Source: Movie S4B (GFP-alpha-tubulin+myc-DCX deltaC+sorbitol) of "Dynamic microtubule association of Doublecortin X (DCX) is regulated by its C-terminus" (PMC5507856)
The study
The authors use fluorescence recovery after photobleaching (FRAP) in living cultured cells to measure how DCX and tubulin exchange on microtubules, comparing full-length DCX with DCX ΔC (residues 1–275, lacking the C-terminal region), with and without drugs or hyperosmotic stress.

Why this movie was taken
It is one of a set testing tubulin exchange under hyperosmotic stress, alone or with a DCX construct. COS-1 cells (monkey, fibroblast-like) express GFP-α-tubulin (green, the only channel) and myc-tagged DCX ΔC, which is not visible. Cells were treated with 0.5 M sorbitol for 1 h. Single confocal view, 63x objective, 37 °C. Per the methods, ten prebleach images were taken, a small region was bleached (1 s, full laser power), then images were recorded every 3 s for 60 s. The file has 60 frames, so its exact frame timing is unsure. No clock or scale bar is printed.

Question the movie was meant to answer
How does GFP-α-tubulin fluorescence in the bleached region behave over time in a sorbitol-treated cell expressing DCX ΔC?

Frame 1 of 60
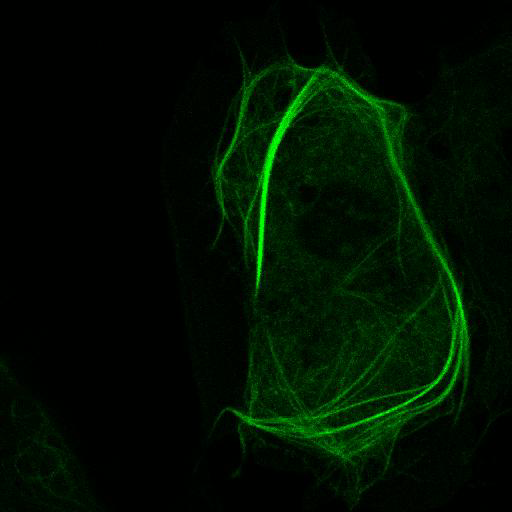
This COS-1 cell has built much of its microtubule network into thick, curved bundles that sweep around the cell margin, with only sparse finer filaments crossing the interior. GFP-α-tubulin reports tubulin dimers incorporated into the lattice, while the faint haze between filaments is probably unpolymerised dimers plus out-of-focus polymer; the dim oval inside the arc is probably the nucleus, which largely excludes tubulin. Microtubules normally grow and shrink at their ends, trading dimers with this soluble pool, whereas dimers within the lattice stay mostly fixed.

Doublecortin, known from other work to bind between protofilaments, stabilise microtubules and promote bundling, is present here as the unseen DCX ΔC and probably contributes to these bundles. A dim neighbouring cell keeps thin, wavy, separate filaments, consistent with that, though its DCX ΔC expression is unknown. Sorbitol draws water out and crowds the cytoplasm; in other cells, hyperosmotic shock slows microtubule growth and shrinkage.

Bleaching will ask whether unbleached tubulin can replace darkened subunits, through end turnover, new growth or sliding of neighbouring microtubules. No bundle yet carries a dark gap: the brightest is continuous along its visible length, so this appears to be the prebleach state.

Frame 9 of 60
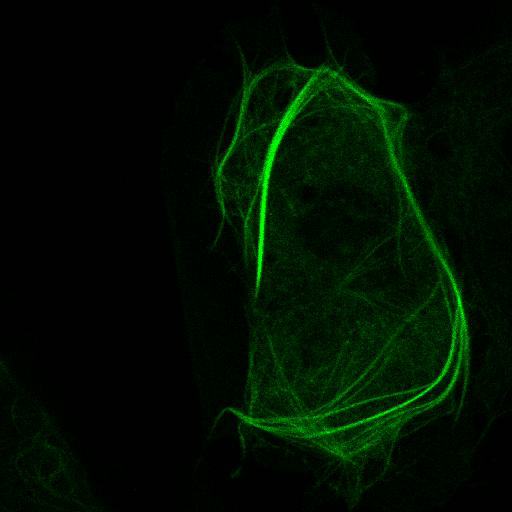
The microtubule network holds steady through these frames, with no bleached gap in any bundle, so the cell still appears to be in its prebleach baseline. The brightest bundle keeps its curve and its tapered end stays in place, showing no net lengthening, shortening or bodily sliding. Even the sparse interior filaments, whose growth or shrinkage should be easiest to see, keep nearly the same paths; the small differences in haze and fine texture are no larger than frame-to-frame noise.

This stillness fits a lattice stabilised by DCX ΔC, dynamics slowed by sorbitol, or both, and the movie alone cannot separate them. Nor does it prove that tubulin exchange has stopped: inside a dense bundle, individual ends could add and lose dimers, or neighbouring microtubules could slide, without altering its outline. Bleaching is needed to expose that hidden turnover, and this stable baseline means a later dark gap should be readable without large bundle movements confusing it.

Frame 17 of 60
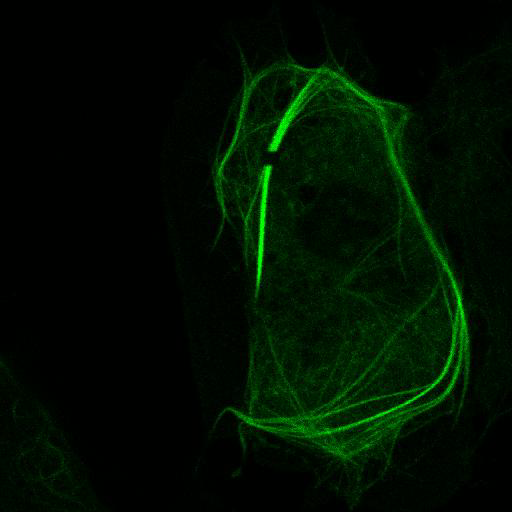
The laser has bleached the GFP-α-tubulin in a short stretch of the thickest bundle, and the bundle is not visibly replacing it. The gap appears between frames 10 and 11, as expected after ten prebleach images. Bleaching should silence the fluorophores without cutting the polymer, and both flanks keep their alignment and curve, with no sign of recoil or shrinkage from the gap.

Through frame 17, about 18 s if frames are 3 s apart but only about 7 s if all postbleach frames span 60 s, the gap keeps sharp, nearly stationary edges. Its signal creeps up from about 4% to 7% of the prebleach level, evenly across its width and without a thread. That small rise fits dimers diffusing back into the haze, or GFP leaving a reversible dark state, rather than labelled microtubules growing or sliding in.

The bleached margin beside the bundle still looks darker than nearby cytoplasm. Free dimers normally return within seconds, so their movement may be hindered by crowding, or part of the haze may be poorly mobile. The interval is too short to exclude slow turnover or to separate sorbitol's effect from that of DCX ΔC.

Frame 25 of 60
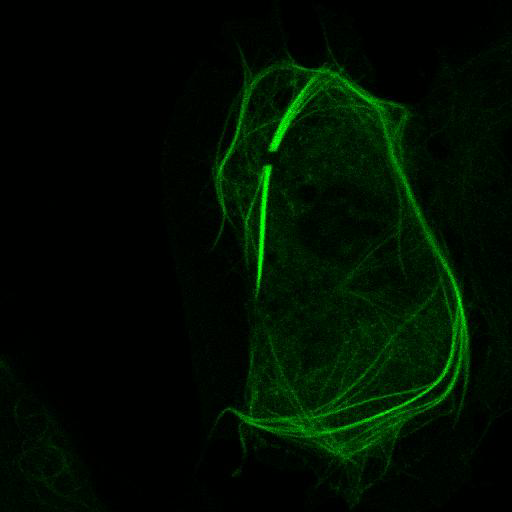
The bundle still shows no visible regrowth of labelled microtubules through its bleached stretch, about 42 s after bleaching at 3 s per frame or 17 s if all postbleach frames span 60 s. The gap is only slightly brighter than before, at about 8% of the prebleach level, still below the surrounding cytoplasmic haze; its edges stay sharp and no bright thread crosses it. The slight rise is spread evenly, as expected for soluble tubulin rather than for growth from a flank. Both flanks stay bright and aligned, giving no sign that the bundle is disassembling.

The stationary mark does not rule out activity at distant ends: a microtubule spanning the gap can gain and lose dimers at its tips, or even treadmill, without moving its bleached stretch. Refilling requires an end to pass through that stretch, or repair of the lattice there. In ordinary interphase cells, microtubule tubulin recovers with a half-time of about 200 s [PMC3610906], so only modest recovery would be expected by now. The missing recovery therefore fits a stabilised, slowed network but does not yet prove unusual arrest.

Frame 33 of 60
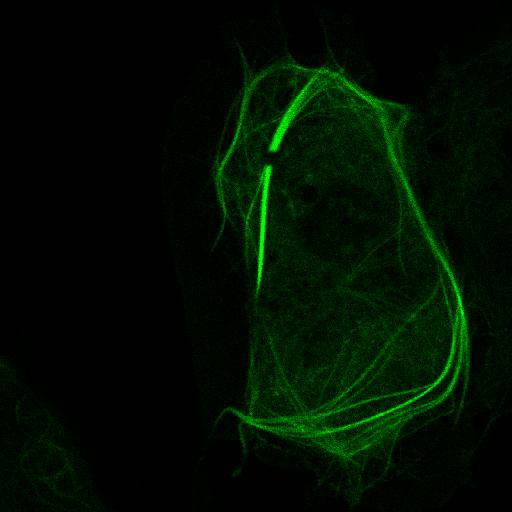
The bundle still does not visibly rebuild its bleached stretch with labelled tubulin: the gap remains dark, with sharp edges and no thread or brightening front advancing from either flank. That absence again argues against labelled ends growing through the gap or microtubules sliding past one another at a detectable level. The flanks, and the fine filaments beside the lower one, keep their paths, so this cell's network is also nearly static.

The faint bleached margin on the nuclear side of the bundle has regained about half of its lost signal, while the margin on the other side lags. Part of the haze is therefore probably mobile tubulin, returning more slowly than free diffusion would predict, which could reflect a crowded cytoplasm. The bundle's missing recovery is then hard to blame on an absence of soluble dimers. The signal is weak, so the pace is tentative.

At 3 s per frame this is about 66 s after bleaching, already beyond the stated 60 s recording; if all postbleach frames span 60 s, only about 27 s have passed.

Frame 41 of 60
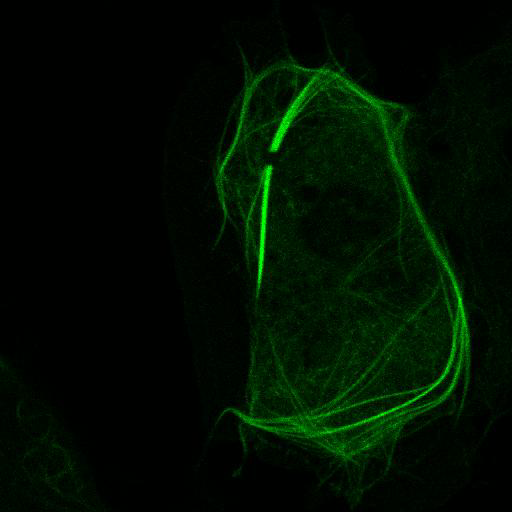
The bundle again shows no visible regrowth of labelled polymer into its bleached stretch. The gap stays dark across its full width, its signal has not risen measurably since frame 33, and no labelled filament enters from either flank. The fine filaments beside the lower flank and the sparse ones near the nucleus also keep their paths, showing no net growth or shrinkage at this resolution.

The dim neighbouring cell is different: its wavy filaments have crept steadily toward this cell since the start, by now about 0.4 of the gap's length, while keeping their loops and crossings. Its network is being carried as a whole, probably by movement of the cell or its edge, rather than rebuilt. The bundled cell shifts far less, so field drift cannot explain this, and sorbitol has not stopped all movement.

The steady flanks also bear on whether the laser damaged the polymer. In ordinary cells, freshly severed microtubules usually shrink quickly from the exposed plus ends, which would widen the gap; here it does not widen. Bleached but intact polymer remains the likelier reading, although a crosslinked or sorbitol-slowed bundle might hold even cut ends in place.

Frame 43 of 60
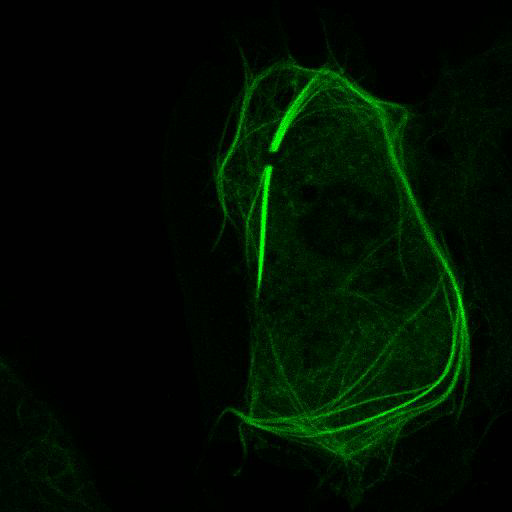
The bundle shows no visible tubulin replacement over these two frames: the bleached stretch stays dark between sharp edges, and the flanks and the fine filaments around the nucleus keep their paths. Slight differences in faint texture beside the gap are within noise and compression.

The gap's length now makes this stillness more informative. It spans only about one thirtieth of the cell's length, probably around 2 µm for a typical COS cell, though no scale bar confirms this. In ordinary cells, plus ends grow at roughly 10 µm per minute, so one could cross such a gap in about 12 s, well within the postbleach time on either timing estimate. Probably few labelled ends are growing through this stretch, or growth is strongly slowed. One or two new microtubules could still be too faint to see here, and the contributions of DCX ΔC and sorbitol remain inseparable.

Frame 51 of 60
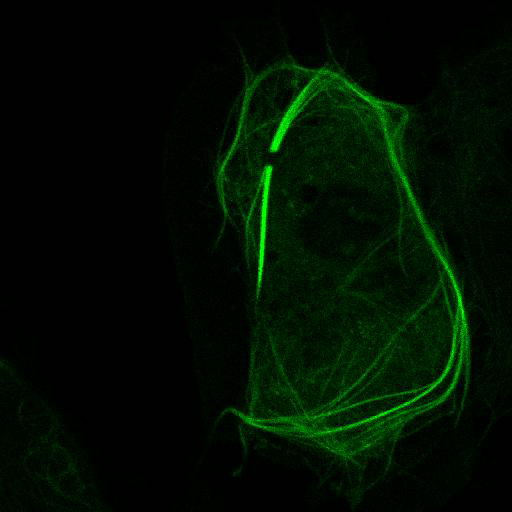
The bundle continues to hold its tubulin in place: after roughly 48 s (if the postbleach frames span 60 s) or 120 s (at 3 s per frame), no labelled microtubule visibly refills the bleached stretch. Both gap edges stay sharp, and the surrounding filaments keep their paths. The unsaturated bundles on the far side of the cell and the haze remain within a few percent of their prebleach brightness, so fading during imaging is unlikely to be hiding an appreciable recovery. The gap's length, unchanged within about 3%, also argues against motors drawing the bundle's microtubules past one another, although crosslinks could restrain them even if motors are active.

This stability concerns only tubulin. Microtubule-associated proteins can bind and release while the lattice beneath them stays fixed; tau, for example, recovers within seconds on microtubules [PMC3610906]. The companion movie of GFP-DCX ΔC in a sorbitol-treated cell shows the bleached protein climbing from about 45% to over 80% of its starting signal within some ten frames. The unlabelled DCX ΔC here is therefore probably also exchanging on a nearly static lattice, although this movie cannot show it.

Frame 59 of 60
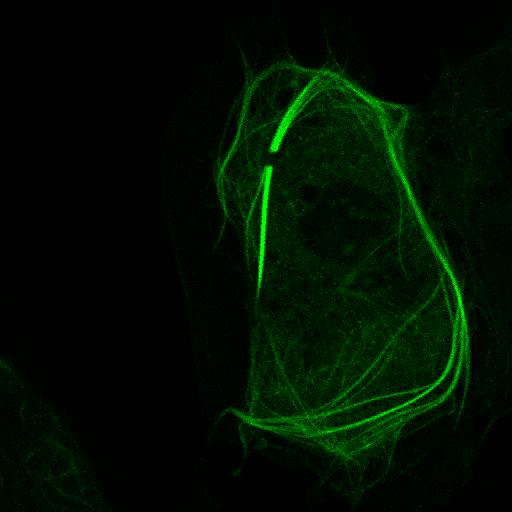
The bundle nears the end of the recording with its bleached polymer essentially unreplaced, about 58 s after bleaching if the postbleach frames span 60 s, or about 144 s at 3 s per frame. The gap has risen only to about 10% of the prebleach level, slightly below the haze of the nearby cytoplasm, and it has filled evenly rather than along any line. Its edges remain in place along the bundle, and the flanks and this cell's network do not visibly rearrange.

The fine filament running beside the lower flank helps judge sensitivity. It is dimmer than the bundle yet easily seen, and much fainter filaments are visible inside the cell, so a bundle rebuilding even a tenth of its polymer should have shown as a thread or band above the haze. One or two single microtubules could still be missed.

Over this window, then, GFP-α-tubulin in the bundle behaves as almost wholly immobile, while some tubulin in the cytoplasm probably moves. DCX ΔC binding, bundling and sorbitol probably combine to limit turnover, but assigning their roles needs cells with each treatment alone. Slower exchange over many minutes, and whether removing sorbitol would restore it, remain untested here.

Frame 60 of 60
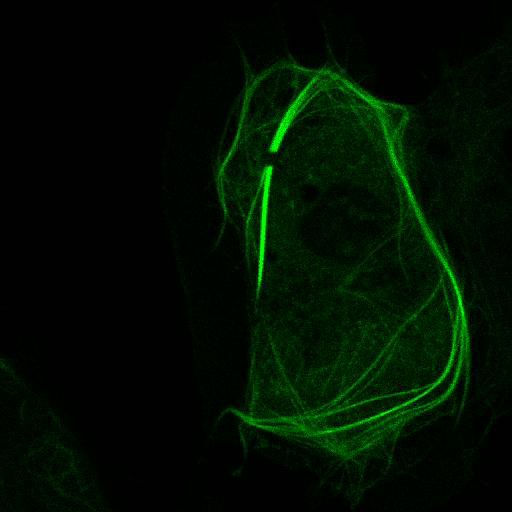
The microtubule network does not visibly change in this final frame: the bundle's bleached stretch stays dark between sharp edges, and no labelled filament crosses it. On the far side of the cell, the curved bundles and the thin filaments branching into the interior also keep their paths, as they have since bleaching. The stillness therefore extends beyond the bleached bundle, which suggests a cell-wide restraint, such as sorbitol or widespread DCX ΔC binding, rather than local laser damage. Unchanged outlines there do not by themselves measure tubulin exchange.

The flanks are close to display saturation, so their steady brightness alone could hide small losses of tubulin. The dark gap and the dimmer far-side bundles are not saturated, so the absence of visible polymer recovery stands.

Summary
Microtubules exchange GFP-α-tubulin mainly at their ends; dimers inside the lattice stay largely fixed. Bleaching darkens subunits in place, so recovery of polymer requires labelled ends growing through the gap, neighbouring microtubules sliding in, or lattice repair.

Before bleaching, this sorbitol-treated COS-1 cell kept thick bundles curving around its margin and sparse filaments inside, with little change in their paths. The laser bleached a short stretch of the brightest bundle between frames 10 and 11. From then to frame 60, about 60 s if the stated duration holds or about 147 s at 3 s per frame, the bundle did not visibly rebuild that stretch. Its gap kept the same length within about 3% and stayed sharp, giving no sign of growth through it, sliding or shrinkage. Only a faint, even haze returned to the gap.

DCX ΔC, known to bind microtubules, and sorbitol, which crowds the cytoplasm and in other cells slows microtubule dynamics, probably both contribute. This movie cannot separate them. In the companion cell given sorbitol without DCX, bleached filaments also fail to reappear, so DCX ΔC is probably not required for the missing recovery over this window.

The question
GFP-α-tubulin fluorescence falls abruptly to about 4% of its prebleach level, reaches 7–8% over the next fifteen frames and ends near 10%, still slightly below the neighbouring haze. The rise is even across the gap, so it probably reflects soluble or out-of-focus tubulin, or GFP leaving a dark state, rather than new polymer. Frame 1 shows the intact bundle, frame 17 the dark gap, and frames 41, 51 and 60 the same gap without a labelled thread across it.

The movie answers clearly for polymer in this cell, but only partly as a measurement. Near-saturated prebleach signal makes these percentages upper limits, although unsaturated bundles elsewhere show little fading. Frame timing is unsure. Interphase tubulin normally recovers with a half-time of about 200 s [PMC3610906], so low exchange over one or two minutes does not prove permanent immobility, and one cell cannot assign the cause.

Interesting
First, the dim neighbouring cell's filaments creep toward this cell by about two thirds of the gap's length, keeping their pattern, while the bundled cell shifts only about a tenth of it or less. The neighbour's network therefore moves as a whole in sorbitol; cell movement is a likely cause. Much of the bundle's own small sideways shift is shared by other structures and may be drift. Confidence in the neighbour's movement is high, in its cause low; substrate markers and a membrane label would test it.

Second, the bleached cytoplasm beside the gap regains roughly half of its lost signal, but slowly. Some tubulin there is probably mobile, with crowding slowing it. Confidence is low, given the weak signal. Bleaching haze away from bundles and fluorescence correlation spectroscopy would test this.

Third, the lattice may stay still while its binding protein exchanges. In the companion sorbitol movie, bleached GFP-DCX ΔC climbs from about 45% to over 80% of its starting signal within some ten frames, whereas tubulin here barely recovers. Confidence is moderate, because these are different cells. Labelling both proteins in two colours and bleaching the same bundle would settle it.

